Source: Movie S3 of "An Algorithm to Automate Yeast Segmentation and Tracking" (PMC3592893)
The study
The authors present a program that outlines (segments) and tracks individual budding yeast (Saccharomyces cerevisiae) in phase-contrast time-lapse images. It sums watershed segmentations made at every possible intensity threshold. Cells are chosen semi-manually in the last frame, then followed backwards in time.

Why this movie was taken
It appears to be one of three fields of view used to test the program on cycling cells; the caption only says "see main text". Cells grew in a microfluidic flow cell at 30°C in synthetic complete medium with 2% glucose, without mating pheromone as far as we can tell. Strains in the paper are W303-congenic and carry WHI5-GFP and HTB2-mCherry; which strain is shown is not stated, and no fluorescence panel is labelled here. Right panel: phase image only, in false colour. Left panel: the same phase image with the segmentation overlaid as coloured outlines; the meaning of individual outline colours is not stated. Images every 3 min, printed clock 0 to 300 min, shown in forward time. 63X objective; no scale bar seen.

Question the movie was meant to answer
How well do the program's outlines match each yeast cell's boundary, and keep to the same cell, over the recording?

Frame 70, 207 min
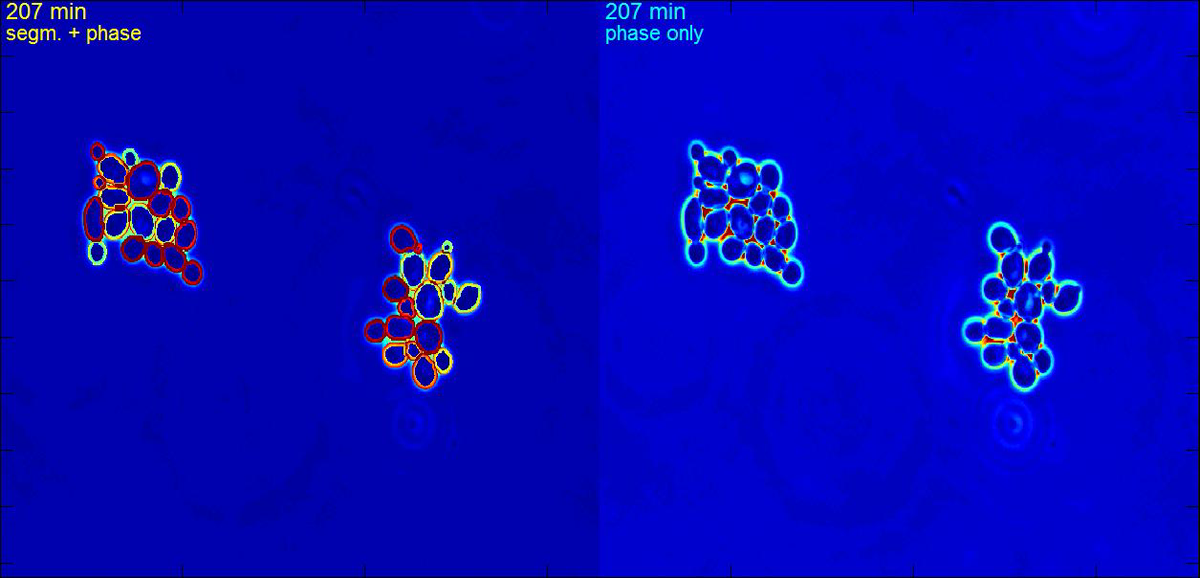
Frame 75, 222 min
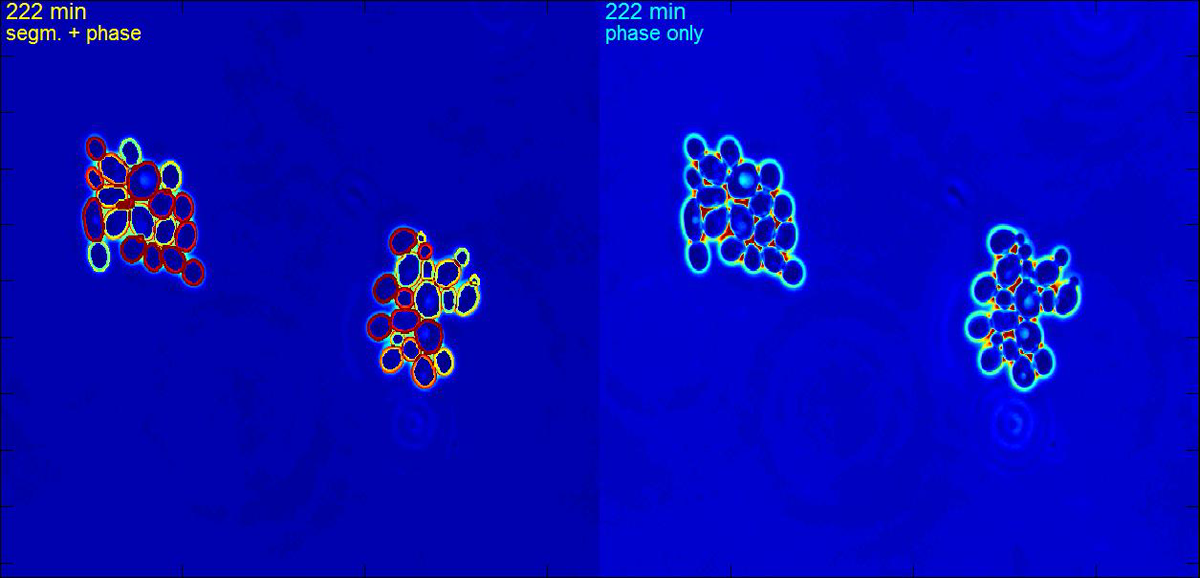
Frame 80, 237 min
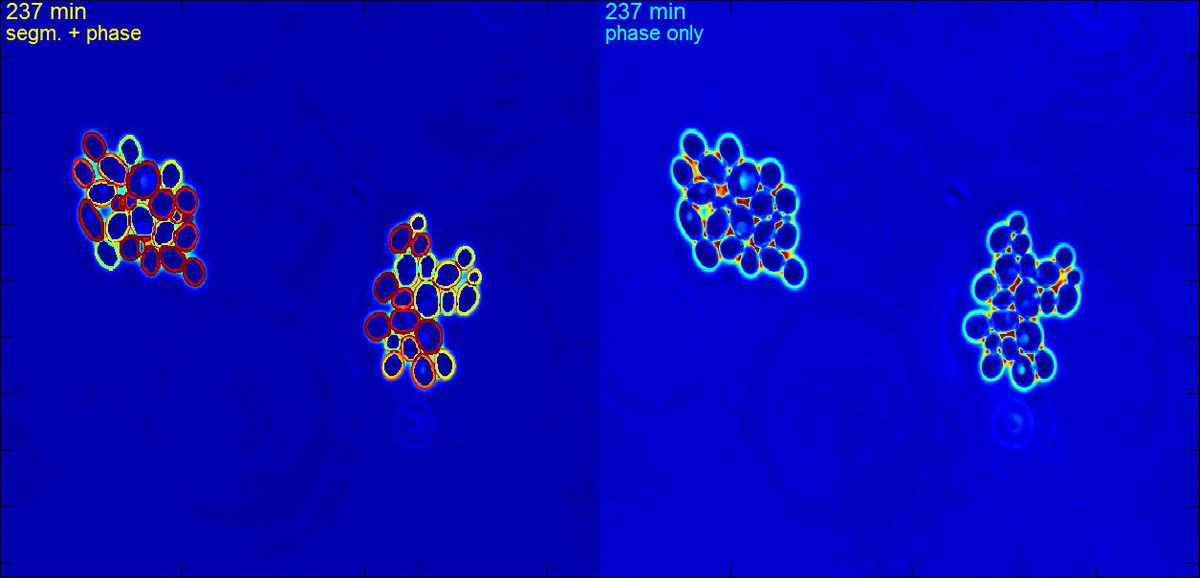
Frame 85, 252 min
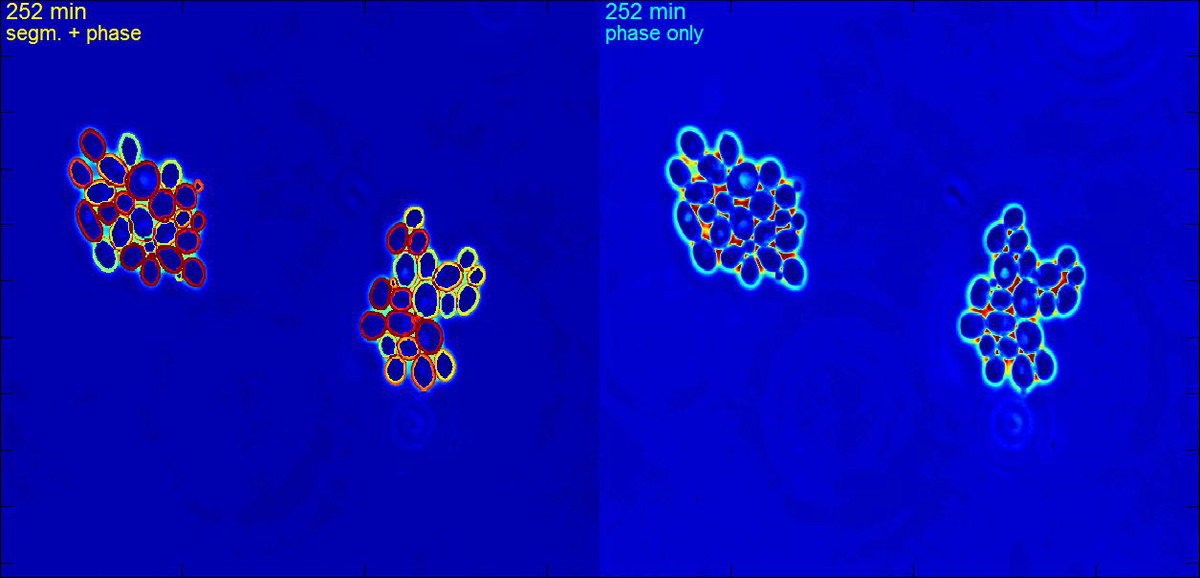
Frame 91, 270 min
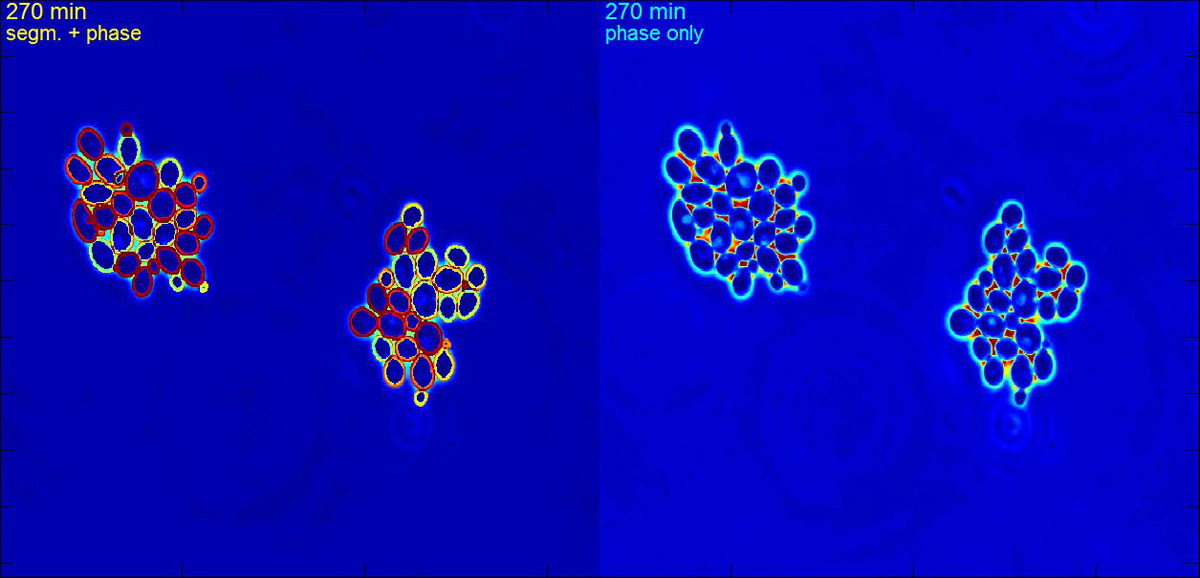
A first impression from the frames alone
A founder that has already budded resumes whole-cell growth and roughly doubles its outlined area. Frames: the smallest founder budded by about 15 min and kept nearly the same size for some 190 min, then its outline enlarged steadily to 300 min while the other four founders changed modestly. From established knowledge, growth goes mainly to the bud while budded, so sustained body growth suggests a long unbudded G1 or a loss of polarised secretion. Its surroundings also change: new buds emerge along its flank, but none is securely its own. Release from compression or tilting in the crowd could also enlarge the outline.

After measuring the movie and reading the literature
One yeast cell doubles without a visible bud
In an ordinary growing yeast colony, one cell of 46 long-followed cells, which had already made two buds, doubled its own outlined area in about two hours while making no new bud that could be seen; why is untested.

The cause cannot be tested here: the movie carries no nuclear signal and no depth. What can be tested is whether the growth is real and whether the cell budded.

A budding yeast mother normally changes little while its bud takes most of the growth. The smallest founder of the left trio budded at about 18 and 120 min, stayed near 300 px2 until about 190 min, then grew steadily to about 600 px2 by 300 min. A measurement from the raw phase panel alone gave 286 to 583 px2, so the outline did not swallow a neighbour. It was the only one of 46 long-lived tracks in three fields to double in that window; the next, 1.48-fold, was a squeezed cell rebounding within six frames. The founder instead rose gradually to twice its uncrowded size, its short axis widening from 15 to 24 px, which tilting of an elongated cell would not do.

Two buds appearing at its flank near 231-234 min are better assigned to neighbours: dark bridges persist to those cells, while bright gaps separate the buds from the founder from frame 86. The test is imperfect. Calibrated on all assigned pairs, joined and merely touching cells overlap, and the first value for one bud did not exclude the founder. No new bud was attributable to it for its last 177 min; a hidden one remains possible.

The likeliest cause, an extended unbudded G1 in which ordinary growth stayed in the body, is inference, at about 0.45. Its area doubling time, 107 min, equals the cluster's 110 min, so growth need only have been kept, not accelerated. Two measurements speak against certainty. The founder stayed darkly bridged to its second bud, more so than other assigned pairs of that age, and that bud did not bud again; a pair arrested before separation is nearly as likely. And among 11 of 67 cells without an assigned bud for at least 170 min in a noisy automatic lineage, only this one doubled; the rest gave 0.93 to 1.48. Lack of budding alone does not explain it.

Neither other cycling field repeats it in the window. One S1 cell grew 1.75-fold, then budded and stopped enlarging, with its earlier budding state unresolved.

The source paper neither mentions nor plots it. Body growth during imposed G1 arrest or blocked budding is known, as is the G1 peak of mother growth. What is left is a single spontaneous, unmarked instance. Whi5-GFP and HTB2-mCherry images, if recorded, would settle the stage.

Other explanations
1. Arrested large-budded pair before separation (mitotic or checkpoint delay), about 0.35. For: founder and D42 both without a new bud; volume proxies rise 2.9x and 1.9x; the bridge stays at 50-59. Against: D42's fast growth ended while the founder later outgrew it. Not excluded.
2. Founder is mother of the f78 bud, about 0.08. Against: bridge 155-209 from f86 versus 24-42 to G31, growth continuing at 3 px2/min. For: value 53 at f80 falls within the joined range.
3. Hidden bud above or below, about 0.07. Untestable without depth.
4. Release from crowding or tilt as sole cause, about 0.05. Against: minor axis 15 to 24 px, end area twice that at f20, gradual rise; the rebound control took six frames. For: area dipped about 10% at f50-60.
5. Outline artefact, about 0.02 (phase-only agreement).
6. Water or vacuole swelling as contributor, about 0.1: core brightness rose 3.7 to 20, but G31 rose to 17.
7. Lost polarised secretion: no evidence and no test available.
Items 3 and 6 can coexist with others, so the numbers are not a strict sum.

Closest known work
Nearest opened: PMC6386581 (passages): yeast blocked in G1 with cdc28 alleles keep growing, 65 to 600 fL in 6 h. Same: body growth without budding. Differs: imposed block, far larger cells.
PMC6303054 (opened, passages): cells reversibly blocked from budding enlarge isotropically. Differs: engineered block.
PMC10371227 (opened, passages): mother growth peaks in G1, the bud dominates in S/G2/M. Same: the partition expected. Differs: normal cycles.
PMC11630823 (not opened, abstract): DNA break causes pre-anaphase arrest, relevant to rival 1.
PMC12633300 (not opened, abstract): cln3 mutants are large.
Left as new: only that one cell did this without an imposed block, after two buds, beside dividing neighbours.

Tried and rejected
Absorbed neighbour: rejected. Tilt or release alone: rejected. Bridge brightness as proof of division from D42: withdrawn after calibration. 'No bud, therefore doubling': not supported as a rule (1 of 11). Window values 14.3, 4.2 and 2.4 discarded because they start from small outlines at frame 1. Phase-only areas of the vacuolated founders discarded. Budding state of the S1 parallel unresolved. Automatic lineage is too noisy for a rate of non-budding.

